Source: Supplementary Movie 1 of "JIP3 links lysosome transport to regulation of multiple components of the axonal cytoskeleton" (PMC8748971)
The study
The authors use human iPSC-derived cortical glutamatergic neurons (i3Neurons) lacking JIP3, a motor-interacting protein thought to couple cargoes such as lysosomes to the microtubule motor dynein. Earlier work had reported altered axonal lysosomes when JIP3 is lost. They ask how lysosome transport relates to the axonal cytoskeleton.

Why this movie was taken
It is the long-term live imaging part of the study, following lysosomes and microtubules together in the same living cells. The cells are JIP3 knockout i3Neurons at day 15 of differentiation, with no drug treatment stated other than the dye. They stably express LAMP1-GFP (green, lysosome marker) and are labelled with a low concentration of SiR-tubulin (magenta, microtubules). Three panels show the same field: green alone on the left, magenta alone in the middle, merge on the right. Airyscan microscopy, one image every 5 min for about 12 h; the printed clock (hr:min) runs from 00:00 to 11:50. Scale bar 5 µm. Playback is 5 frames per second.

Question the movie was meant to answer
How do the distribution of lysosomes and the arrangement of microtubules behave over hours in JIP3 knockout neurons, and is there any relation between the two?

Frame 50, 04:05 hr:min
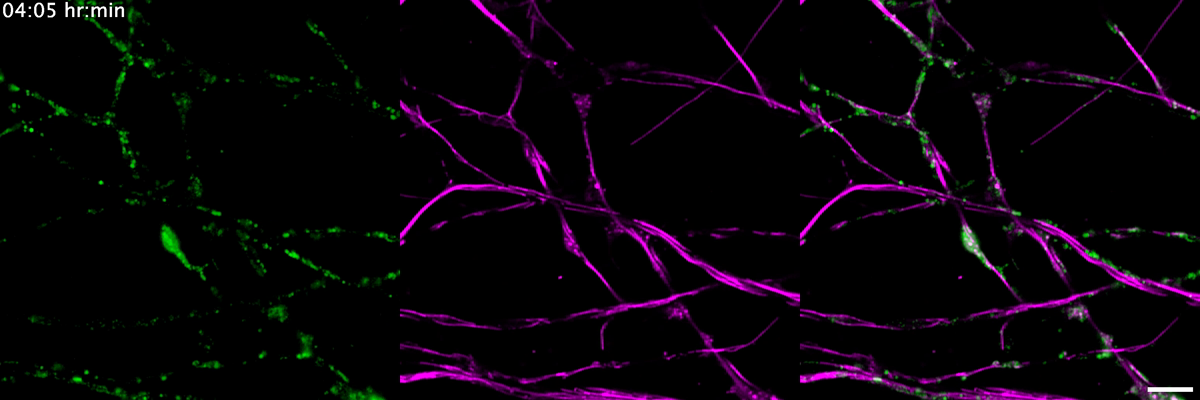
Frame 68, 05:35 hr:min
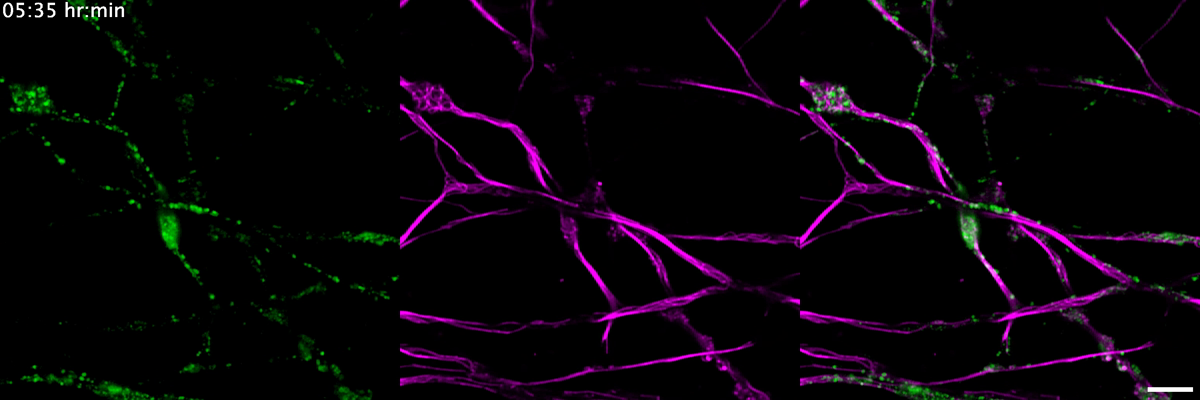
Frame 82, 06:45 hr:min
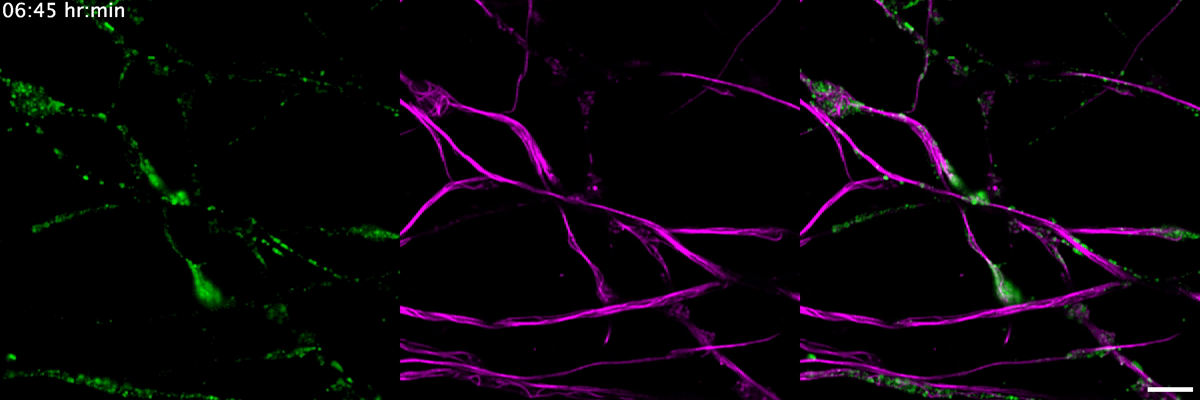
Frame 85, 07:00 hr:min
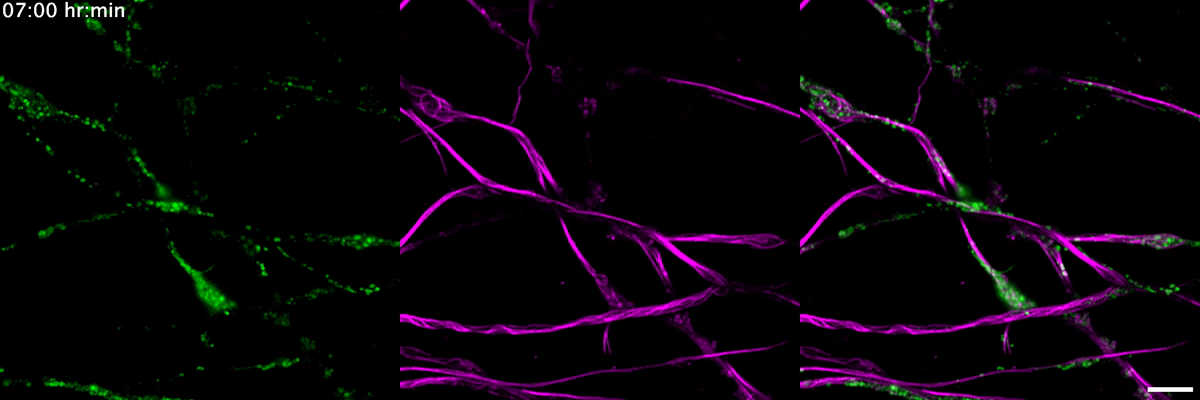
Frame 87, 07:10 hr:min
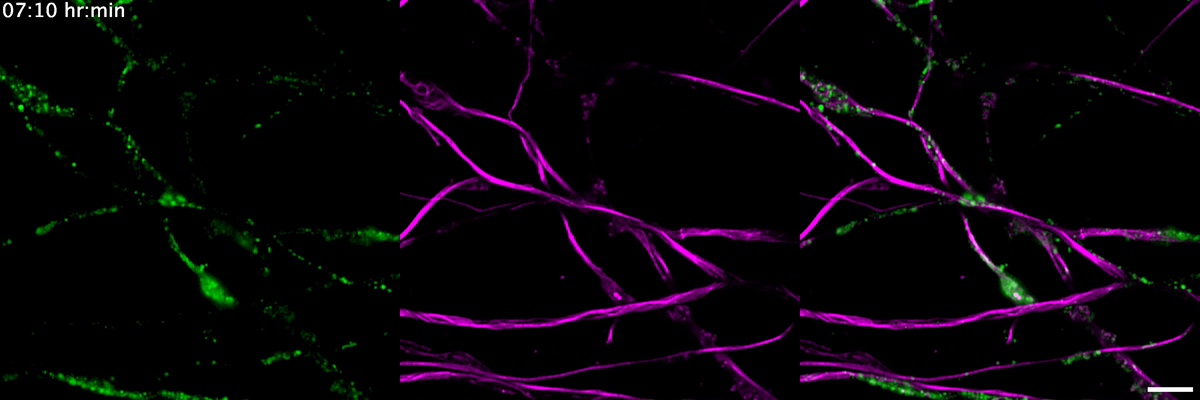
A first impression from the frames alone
A site where the microtubule track ended becomes a lasting LAMP1-bearing spur and a boundary for the lysosome store. Seen: at 03:00 and 03:20 the tubulin strand stops partway down this neurite, with a small LAMP1 hook at its end at 03:00. A LAMP1-positive, tubulin-poor side projection appears at nearly the same place at 03:40 and 04:20. After the store relocates, a spur or stub at that place forms the neck of the new swelling from 06:25 to at least 10:25. At 11:50 the lysosome train again ends in a hook there and only a thin tubulin strand continues. A stationary dye particle nearby stays at almost the same field position, so this is not a drift coincidence. Inference: a local break may leave a lasting specialised site, such as a branch point, membrane protrusion or cortical anchor, that limits how far organelles back up. The notes treat the spur as a brief filopodium and do not link these times.

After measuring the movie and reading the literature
A fixed lysosome-bearing twig beside a swelling
In one human nerve-cell process lacking JIP3, a small lysosome-bearing side projection stayed at the same place for about nine hours, within a micrometre of where the microtubule signal had stopped, but it did not act as a firm edge for the lysosome swelling, and it joins a fine twig that was already there.

Neurons lacking JIP3 pile up lysosomes in swellings that come and go. The first reader proposed that, in one neurite, a local break in the microtubule track left a lasting spur that later bounded the lysosome store. The tests that could decide this, namely membrane and single-cell labels, z-stacks, laser cuts and more sites, cannot be run on this movie: it is one neurite in one field.

The spur is real. After registration to a dye particle it is found in 98 of 107 frames (37-143), at 7.2-7.4 µm along the neurite, with a spread of 0.11-0.14 µm over most of that time; nearby control positions give 0-14%. It is not drift and not a brief filopodium.

Where the track stops is close to it: within 1 µm in 14 of 16 frames at two thresholds, but in 6 of 16 at the most sensitive threshold.

The spur as a boundary does not hold. In frames 80-131 the swelling edge is within 0.5 µm of it in 6 of 52 frames and lies farther down in 42; afterwards the swelling runs back past it, as far as 3.2 µm. Weaker support remains. In frames 50-74, when tubulin again crosses the site, LAMP1 steps down at 7.8 µm in 19 of 25 frames. But the step is stronger a micrometre beyond (22 of 25), and a control site at 3.9 µm steps in 16 of 25. Dense tubulin ends within 1 µm in 39 of 52 frames 80-131, but in 1 of 25 frames 50-74.

The order of events is open. A fine LAMP1-dotted twig reaching from a neighbouring strand is there from frame 4, so the structure was not made from nothing by the break. LAMP1 partly spans the space to the neurite at frame 28 and nearly all of it at frame 31, while the track falls between frames 29 and 30. The break may have helped the arm attach, or the reverse, or neither.

The lower swelling is blurred, so a rise out of focus where the neurite crosses the lower bundle may produce part of the track end and neck.

The paper describes swelling duration and looping, and its Fig. 4 follows another region of this field. Branch sites as organelle hotspots with spread microtubules and microtubule ends as stopping places are known. What is left is one long-lived side contact beside a swelling; any effect on lysosomes is untested.

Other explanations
1. First reader's model: a break creates a lasting site that limits the store. For: track end within 1 µm in 14/16 frames at two thresholds; the arm is nearly continuous only at frame 31, one frame after the track fell. Against: the twig precedes the break by over 1.5 h, a part-arm shows at frame 28 and a spur peak in 4/9 frames 22-30; the edge count is against a boundary. As a whole 0.1; that the break helped the arm attach or stabilise, 0.3.
2. Focus or height step beyond the spur explains the apparent track end and neck. For: the lower swelling is blurred (sharpness 0.12; spur 0.25; upstream 0.31, frames 80-105), and distal blobs are diffuse. Against: the track was bright until frame 29 and fell within one 5 min interval; packed swellings also score low (0.15 upstream, frames 47-74). Contributes 0.45; explains the spur itself under 0.1.
3. Chance crossing by a separate thin neurite with no function. For: the twig comes from another strand and lies roughly in line with a stub below the lower bundle. Against: no continuation on the left side, and the swelling outline is drawn out to the spur in several frames. 0.45; overlaps with the best explanation.
4. Drift or passing filopodia. Against: SD 0.11-0.14 µm over frames 37-74 and 80-131. Under 0.03.

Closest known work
Nearest opened: PMC8916118 (read in part). Cryo-ET of mouse axon branches: branch areas are organelle hotspots and microtubules spread at mature branch points. Same: a side process with altered microtubule packing and nearby organelles. Left as new: one side spur followed for nine hours in a JIP3 knockout human neurite, beside a forming lysosome swelling; no new mechanism.
PMC8748971 (opened): same movie; swelling dynamics and looping, no side junction.
PMC7873188 (opened in part): synaptic vesicle precursors pause at microtubule ends in C. elegans. Same: track ends as repeatable stopping places. Differs: cargo, brief pauses, no side process.
PMC9406316, PMC3585007, PMC4947125 (abstract openings only, not opened): mechanical contacts and axon diameter; jip3 mutant terminal swellings; microtubule disruption in dystrophic neurites. None describes a lasting spur in the opening seen.

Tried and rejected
Rejected: drift and random filopodia; duplicated frames; strict store boundary (6/52 frames within 0.5 µm); rigid pinning at the spur. Withdrawn from my first report: that the contact clearly came before the track loss (a check shows a near-continuous arm only at frame 31), and that dense tubulin ends at the spur through frame 131 (39/52 frames only). Not decisive: the focus test. Less certain: spur positions after frame 132 and in the track gap, because the lateral scan follows the tubulin ridge. The weaker left-side LAMP1 row at about 3.2 µm may explain the control step at 3.9 µm, untested. Searches on mechanism and on JIP3 swellings gave no direct match.

